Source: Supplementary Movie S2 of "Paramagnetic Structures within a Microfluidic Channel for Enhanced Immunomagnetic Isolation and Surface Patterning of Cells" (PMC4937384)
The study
The authors mould stripes of cobalt ferrite nanoparticles onto the glass of a microfluidic channel, place a permanent NdFeB magnet against the 1 mm glass slide, and test how stripes and magnet position affect cells carrying magnetic beads. The cells are RAW 264.7 (mouse macrophage line), mixed with 4.5 µm beads coated with anti-CD11b antibody and pumped through in PBS with 7% dextran.

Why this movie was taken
It shows one of two magnet positions compared in the channel with stripes. Here the magnet covers only half of the stripe area, its upstream edge lying at the middle of the stripe length. Cells are green (calcein-AM); the seven parallel dark bands are the stripes, each 160 µm wide, 4.5 µm thick and 5 mm long, with 160 µm gaps. The channel is 2.4 mm wide and 100 µm deep. Single fluorescence view, 2X objective. Flow direction is not labelled in the frames; flow speed and frame interval for this movie are not stated.

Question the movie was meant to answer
With the magnet in this position, how do the labelled cells move through the channel, and where, if anywhere, do they stop relative to the stripes?

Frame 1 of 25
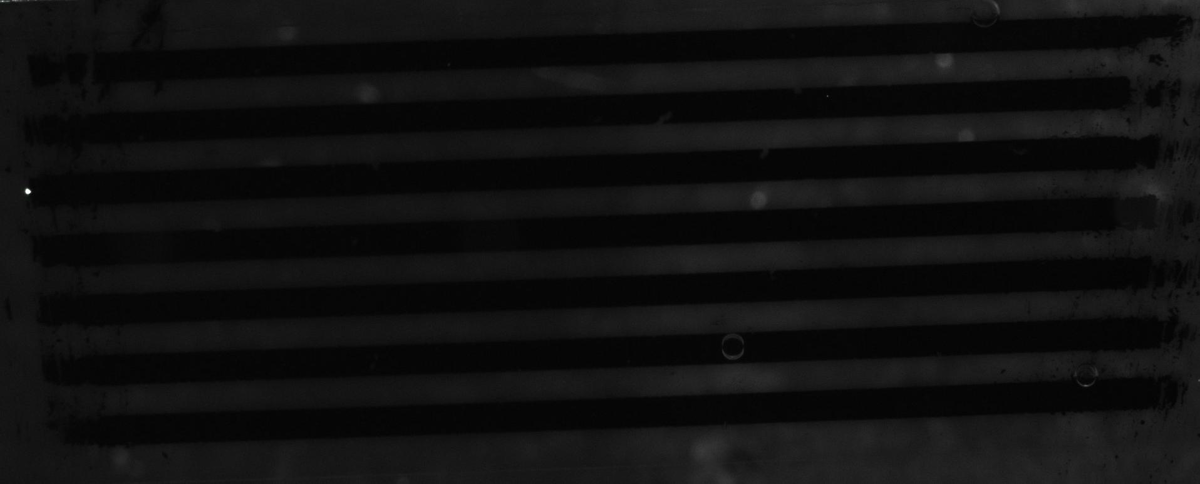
The system is a suspension of living RAW 264.7 macrophages about to be carried by flow over magnetic stripes. These cells display the integrin subunit CD11b on their surface, so the antibody-coated beads attach there and act as magnetic handles. Esterases in a living cell cleave calcein-AM to a fluorescent dye that an intact membrane retains, so a bright calcein signal marks a viable cell but does not show whether it carries a bead. The dextran probably slows settling by making the fluid denser and more viscous.

Each cell is essentially passive cargo. Drag pushes it downstream, while the field gradient pulls its beads toward the glass with a force that grows with bead number. The magnet's edge makes a steep gradient halfway along the stripes, and the magnetised cobalt ferrite should add short-range gradients at its own borders. The experiment asks whether cells stop at the stripe ends, along the stripe borders, at the level of the magnet edge, or not at all.

For now no macrophage has reached the array: nothing in view carries the calcein signal. The one bright point, at a stripe end, is equally bright in every channel, unlike a labelled cell, so it is probably reflective debris. Flow direction cannot yet be read.

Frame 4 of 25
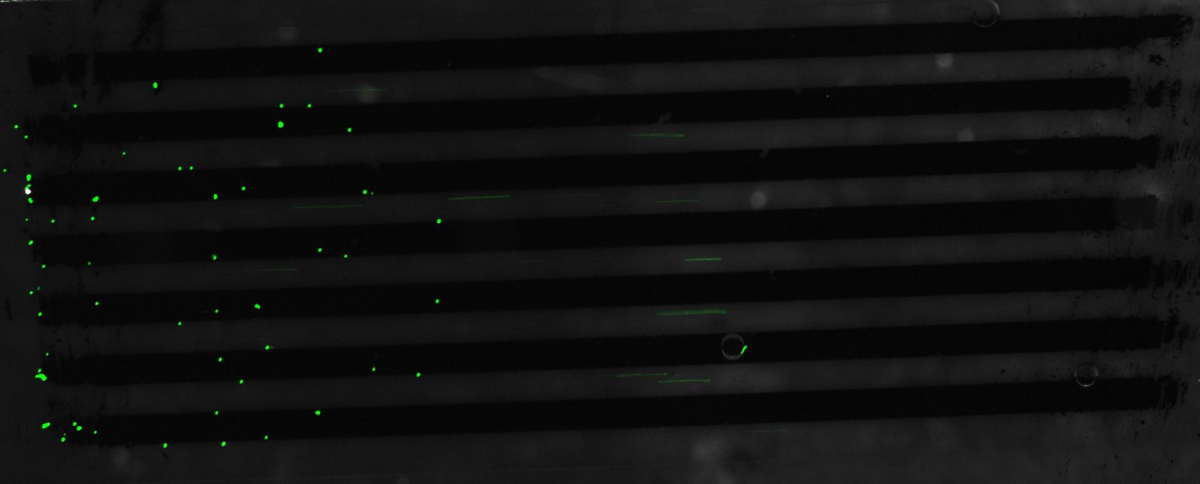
The macrophages have entered the array and are being sorted into two states, carried and captured. The first, about sixteen, appear at frame 3; by frame 4 more than fifty are in view. Carried cells smear into faint streaks parallel to the stripes, each many cell diameters long within one exposure. The ones seen here are over the gaps and mostly near mid-array. Captured cells are sharp points, and those already present kept their positions as new ones joined them, so magnetic attraction, perhaps with friction on the glass, now balances drag on them.

Captured cells occupy essentially one half of the array. Small clusters collect at the stripe ends, and away from the ends nearly nine in ten captured cells sit over the ferrite itself or within about 20 µm of its border, with few in the gaps. So the magnetised stripes probably attract them, with steep gradients where the ferrite stops, although the magnet must also contribute. Clusters may grow because held beads attract incoming ones. Streaking cells may carry fewer beads, travel higher, or simply have entered over a gap.

Streaks alone do not give flow direction, so whether capture lies over or upstream of the magnet remains open.

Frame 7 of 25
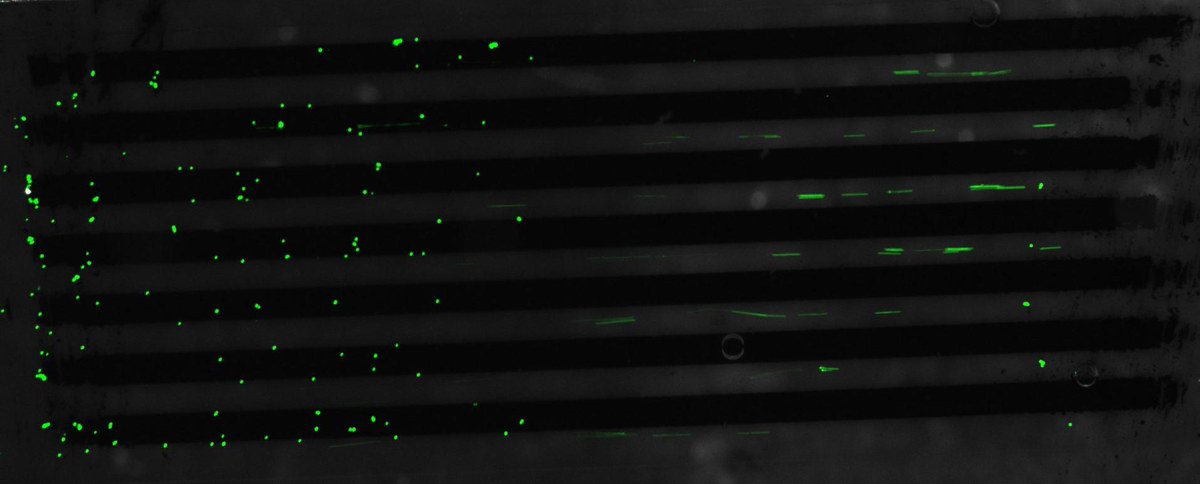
The flow now declares itself: macrophages travel from the early-capture end toward the opposite stripe ends, so the first captured cells lie upstream of the magnet edge. That settles the direction left open earlier. A second capture zone is forming far downstream, within the magnet-covered half. One small group crossed about 0.8 mm, then 0.6 mm, then almost nothing before stopping. Several neighbours stopped at nearly the same level, short of the stripe ends, while other cells kept moving, so the flow had not stopped.

Streaks shorten and brighten downstream. Probably the beads draw cells down into slower fluid near the glass, until attraction and contact overcome drag. Downstream, these cells travel and stop only in the gaps and the outer margin. Held cells show clearly over the upstream stripes, so the ferrite is not hiding them. Stripe fields may steer cells sideways, or cells that came in over a stripe may already have been caught upstream.

Upstream, more than fifty cells have joined the stationary population, almost all over the stripes or at their borders, perhaps those with more beads or starting lower. That population thins out just short of mid-array, while carried cells cross it without pausing, so the magnet edge is not itself a stopping line.

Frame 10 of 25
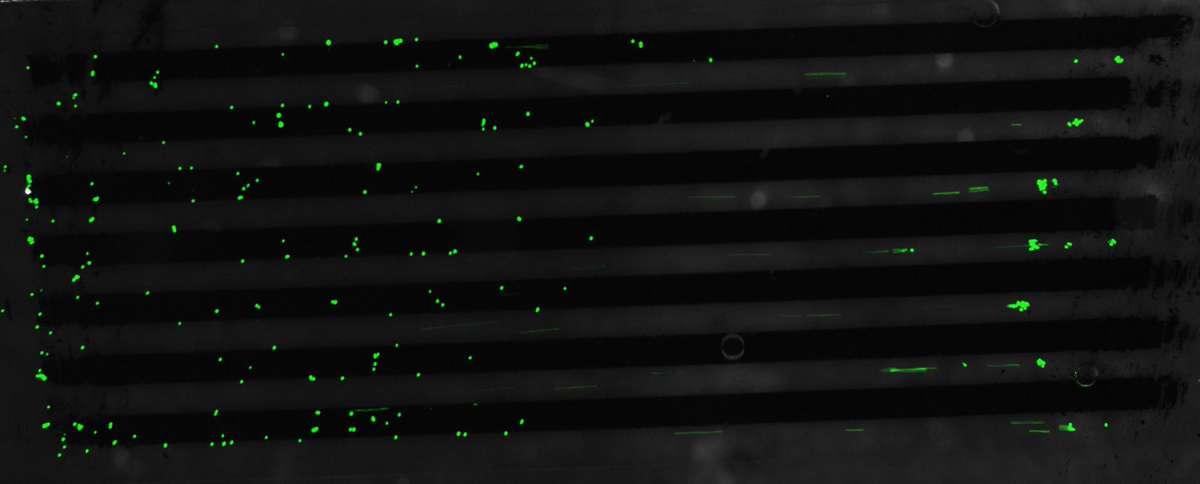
The downstream stopping zone is now trapping cells steadily. In the middle gaps, one or a few macrophages held at frame 7 have become compact clumps at almost the same spots, built by cells arriving from upstream. In the fifth gap the clump extends upstream, supporting the idea that held cells and beads help catch newcomers, by magnetic attraction or simple obstruction. A few cells also stop singly before reaching the clumps.

Clumps now occupy all six gaps and the margin outside the last stripe. They form an arc rather than a straight line, with the middle lanes stopping cells farthest upstream, so the magnet's field shape probably sets the stopping level.

Upstream, about nine in ten held cells kept their places while some forty more joined. Half lie at stripe borders and most of the rest over the ferrite; hardly any lie in the gaps. The population now reaches about mid-array, slightly beyond it along the first stripe. Capture on the stripes upstream but between them downstream suggests that the stripes attract beads on one side of the magnet edge and not on the other, perhaps because the field orientation changes there, though no frame measures it.

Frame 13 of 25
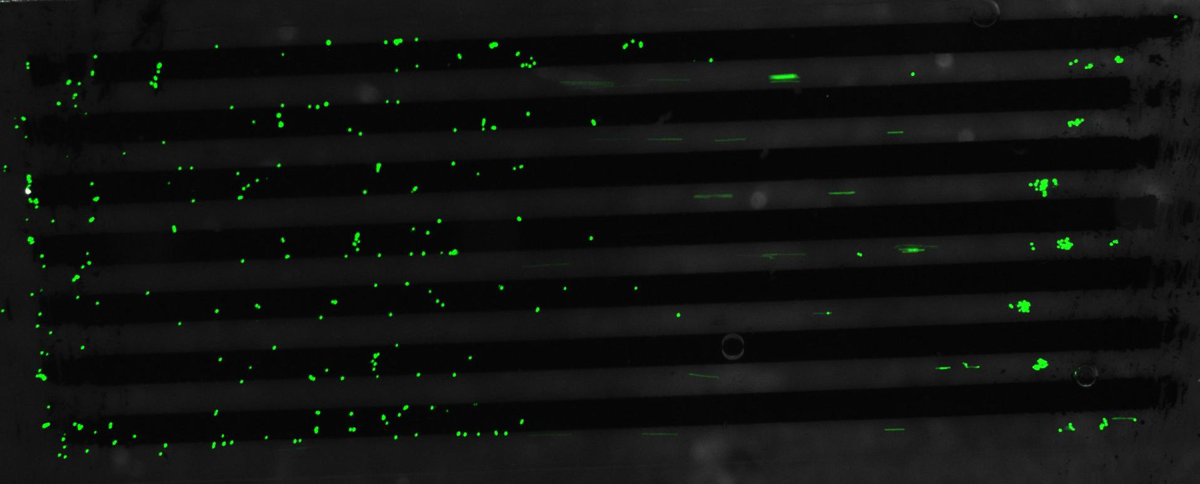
The downstream traps now prove to be a dynamic balance rather than permanent adhesion. In the fourth gap and in the outer margin beyond the last stripe, a clump of macrophages slid about 0.15 mm downstream, halted where one or two cells were already held, and merged with them. Cells at the vacated spots show that those sites can still hold single cells. Both shifts came as newcomers were arriving, so added drag or a collision probably overcame the grip, and bead-to-bead attraction probably helped re-dock the clump.

Other gaps show plain growth. In the sixth gap a moving group slowed, its streak shortening and brightening, then joined the clump's upstream side. The fifth-gap clump became rounder. A streak beyond the margin clump suggests that some cells get past.

Upstream, capture continued at a similar pace: about thirty cells were added, on and along the stripes, and nearly all the rest stayed put. One newcomer is held in the fifth gap just past mid-array, so capture between the zones is rare but not absent.

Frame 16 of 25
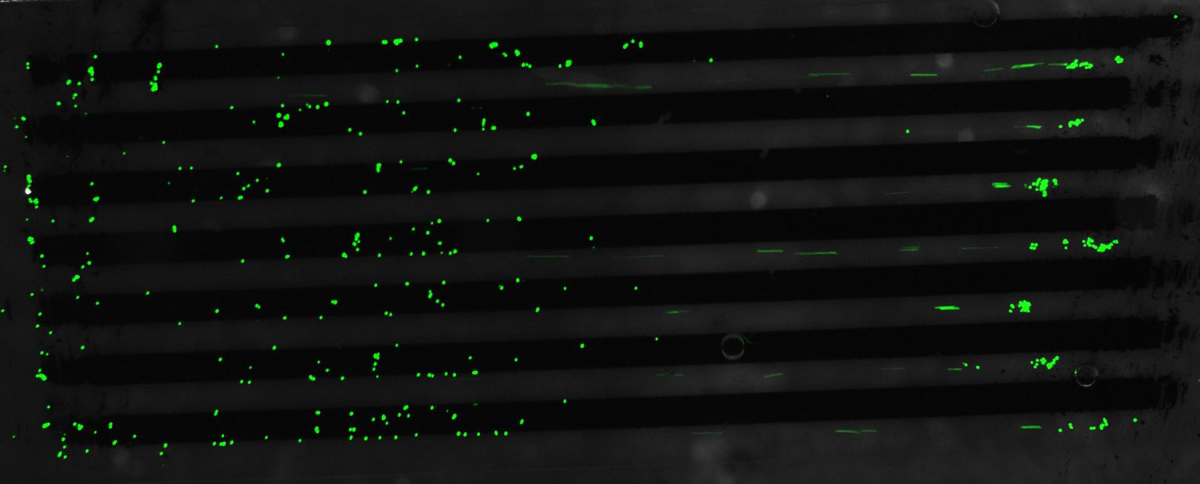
The downstream macrophages now show stop-and-go travel, with capture there partly reversible. In the third gap, a few cells come almost to rest short of the clump, then move again toward it. The lone cell I called held in the fifth gap has gone, so it had only paused. One cell in the outer margin streaks right past the stripe ends, so some escape altogether. Probably attraction and glass contact only just match drag, and small changes in either tip the balance.

In the fourth gap, the clump slid on by another 0.15 mm or so and spread into a chain with cells already held near the stripe ends. Cells then collected at its old site and at another just upstream, so these look like preferred resting places, whether magnetic or due to surface roughness. In the first gap, a large group covered nearly 0.5 mm per frame before docking, perhaps slowed by held cells and beads.

The fifth-gap clump held its place. Upstream, about 95% of the held cells stayed put while some forty more settled on the stripes and along their borders, which suggests a firmer grip there.

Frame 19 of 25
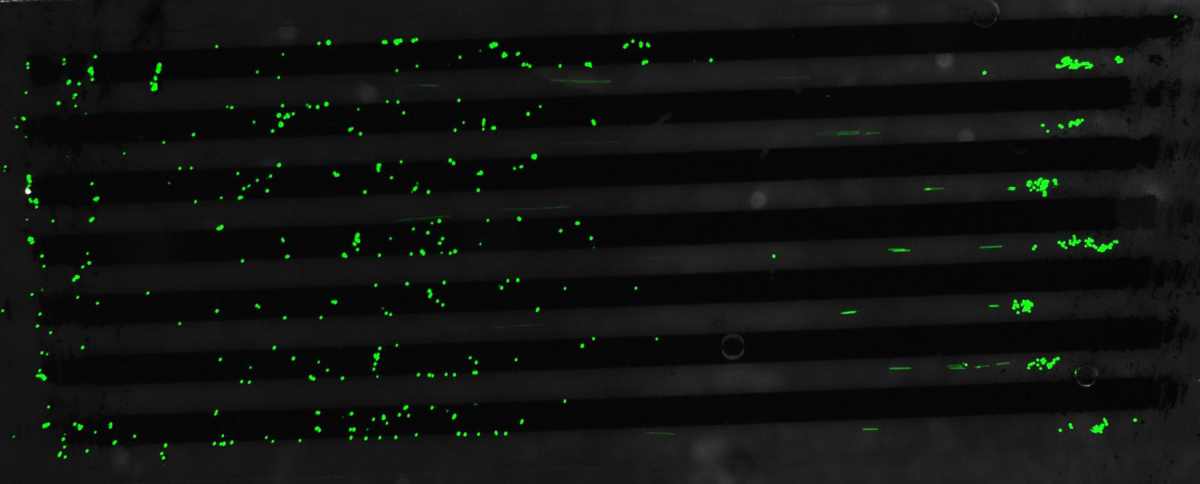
The downstream resting places now behave like weak traps that fill and empty. In the fourth gap, one site built up to about five or six macrophages, then most left and two remained, while the chain ahead lengthened. Probably a larger group meets more drag and collisions, so its weaker-held members slip forward. In the second gap, a paused cell apparently restarted slowly, sped up, then halted behind its clump. In the first gap a lone cell stayed fixed while others streaked past and docked with the clump, so neighbours in one lane differ in grip, perhaps through bead number.

Clumps in the third and fifth gaps held as newcomers joined their upstream sides, and the margin cells drew together.

Upstream, about thirty more cells settled and almost all earlier ones kept their places, but the grip there is not absolute: a pair slid about 0.2 mm along the fourth stripe's border, and a small group near mid-array on the first stripe moved about 0.1 mm. Both re-stopped at the border, which suggests the stripe edge confines cells sideways more firmly than it stops them lengthwise.

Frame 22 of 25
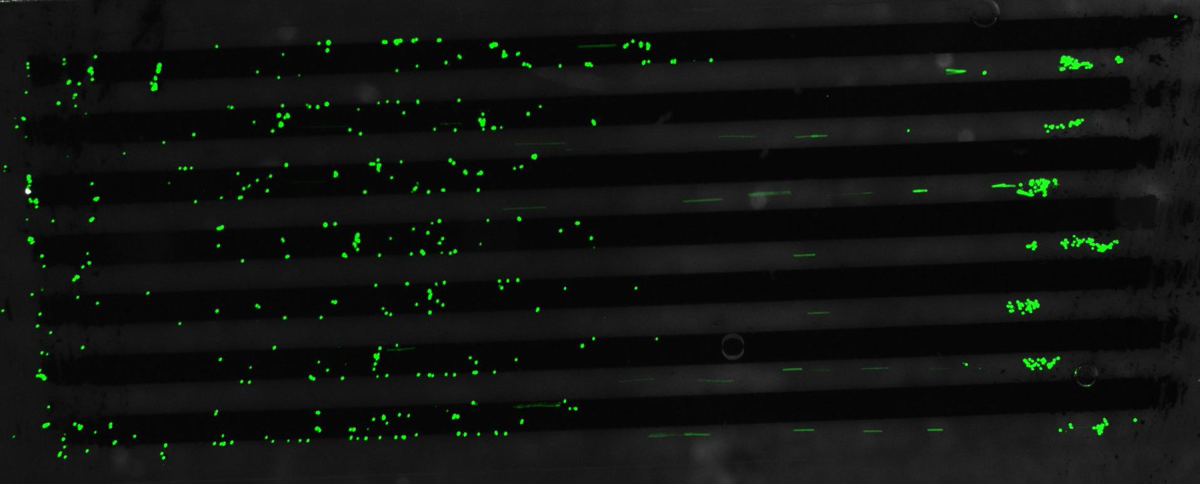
The macrophages keep arriving in groups, and the downstream traps are loading from their upstream sides. In the third gap, a convoy reached the clump with its streaks shortening, and some cells are docking while others trail just behind. In the fifth and sixth gaps, newcomers joined the clumps, which held position. The fourth-gap site that had emptied to two cells now has about five again, supporting a fixed resting place that refills.

Grip still differs between neighbours. In the first gap the lone cell stayed put as others streamed past. In the second gap a cell has stopped about 0.65 mm short of its clump, whereas a paused cell in the fourth gap has left.

Upstream, about thirty more cells settled, including in small groups near mid-array on the first and seventh stripes, while nearly all earlier ones stayed. Streaks well upstream pass close to stripe borders and sometimes over the ferrite, but past mid-array they run near the middle of each gap. Sideways magnetic steering probably centres them, although capture of stripe-side cells upstream would also leave mainly mid-gap travellers.

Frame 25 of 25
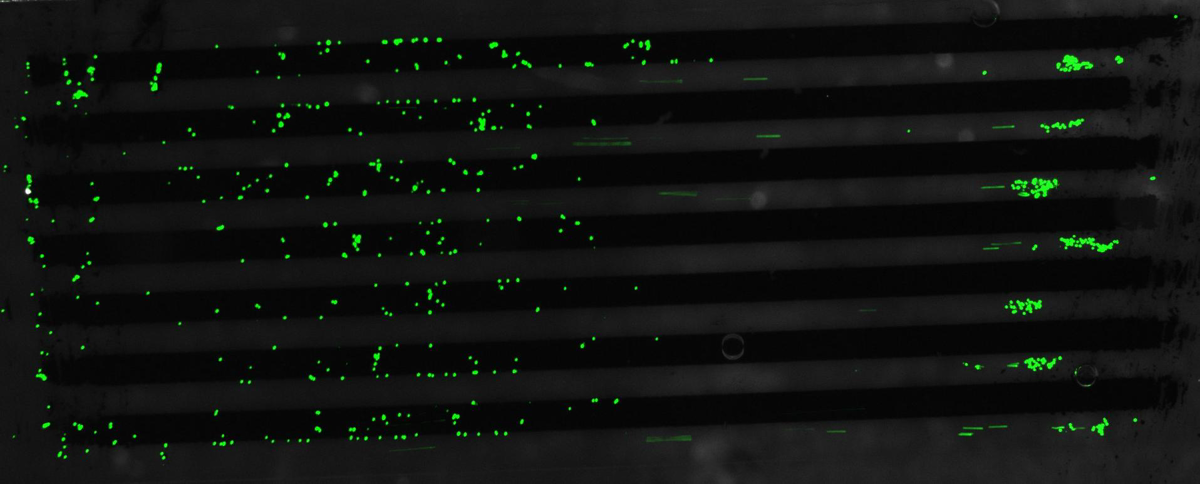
The macrophages end the movie in the two zones set up earlier, with the downstream zone still exchanging cells. In the fourth gap, the refilled resting site released most of its cells into the chain ahead, leaving two, so its fill-and-empty cycle has now repeated. The third-gap clump took in the convoy and extended upstream. One object passed beyond it and stopped near the stripe ends, so the clumps leak, though a cell dislodged from the clump is also possible. In the fifth gap, a cell nearly stopped, sped up again and apparently docked. In the sixth, newcomers are gathering beside a held cell.

Upstream, some thirty more macrophages settled, several lining up along the second stripe's border. On the seventh stripe, as a moving group came through, two held cells left their places and two new pairs stood roughly 0.15-0.2 mm farther along the border. Pushing or regrouping probably shifted them, and they stayed on the border, which supports weak lengthwise but stronger sideways confinement.

Overall, the cells held upstream lie almost entirely on the stripes, about half of them at the borders, while downstream cells collect between the stripes, in the gaps and outer margin, well past the magnet edge. Cells held upstream still make up about two-thirds of the captured calcein signal. Bead number and height probably help decide which zone catches a cell, but neither is measured here, and whether a cell enters over a stripe or a gap may matter too.

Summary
Beads bound to CD11b make these macrophages magnetically pullable. Drag carries each cell downstream, while magnetic attraction, with glass contact, resists it. Times are frame numbers because the interval is unknown.

No cells are present at frames 1-2. The first arrive at frame 3, and by frame 4 cells were held in the upstream half, at stripe ends, over the ferrite and along its borders. By frame 7, other cells had passed the magnet edge at mid-array and kept moving within the gaps. Their streaks shortened as they slowed, and some had stopped near the downstream stripe ends. By frame 10, clumps occupied all six gaps and one outer margin. Through frame 25 most grew as groups docked on their upstream sides, but some slid, merged or leaked cells. A fourth-gap site filled and emptied twice (frames 16-25). Upstream, capture also continued throughout, with roughly thirty to forty new cells every three frames. Nearly all stayed put, though a few slid along borders. At the end about two-thirds of the captured calcein signal lies upstream.

Probably the stripes themselves attract cells upstream, the magnet's field sets the downstream level, and held cells help catch newcomers.

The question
The movie answers where cells stop clearly, and why only partly. Cells stop in two zones. In the half upstream of the magnet edge, they settle singly or in small groups on the stripes: about half at the borders, most of the rest over the ferrite, and only about 3% in the gaps by frame 25, where an even spread would put a third. This zone fills toward mid-array and thins out near the magnet edge. Over the magnet-covered half the pattern reverses: cells travel near the middle of the gaps and along the outer margin, and collect there in clumps mostly 0.3-0.7 mm short of the downstream stripe ends, about 2 mm beyond the magnet edge (frames 7-25). Few stop between. No cells pile up at the edge itself, and stopping downstream is partly reversible (frames 13, 16, 19, 25).

The companion movies help. With the magnet covering the whole array, about nine-tenths of the cell signal ends at or just before the upstream stripe ends. Without stripes, cells spread along the channel with no lanes or downstream clumps, and most keep shifting. So the stripe-bound and gap-bound patterns need the stripes, and the stopping zone depends on magnet position. Field, cell height, bead load and flow speed are not shown, and no magnet-free movie is available.

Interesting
1. Neighbours in one lane differ in grip: a first-gap cell stays fixed from frame 17 to 25 while others pass. This could reflect bead number, hence perhaps CD11b level, or height. The difference is clear, the cause unknown. Image beads in a second channel, or sort cells by CD11b before loading.

2. Cells sit on stripes upstream but between them downstream. The stripes may attract beads on one side of the magnet edge and repel them on the other as the field turns, or stripe-side cells may all be caught upstream. The switch is clear, the mechanism a guess. Map the field, or release cells over a stripe in the magnet-covered half.

3. Cells held from frame 4 to 25 keep about 96% of their calcein signal, so their membranes probably stay intact, though the display is near its ceiling and could hide a small loss. Bound CD11b under pull might still signal: in stretched macrophages, CD11b and the channel Piezo1 interact to shape the mechanical response (PMC8493066). This view cannot resolve that. I am moderately sure about integrity; signalling is a guess. Add a dead-cell dye, image at high magnification, and compare calcium or actin responses with isotype-antibody beads and without the magnet.

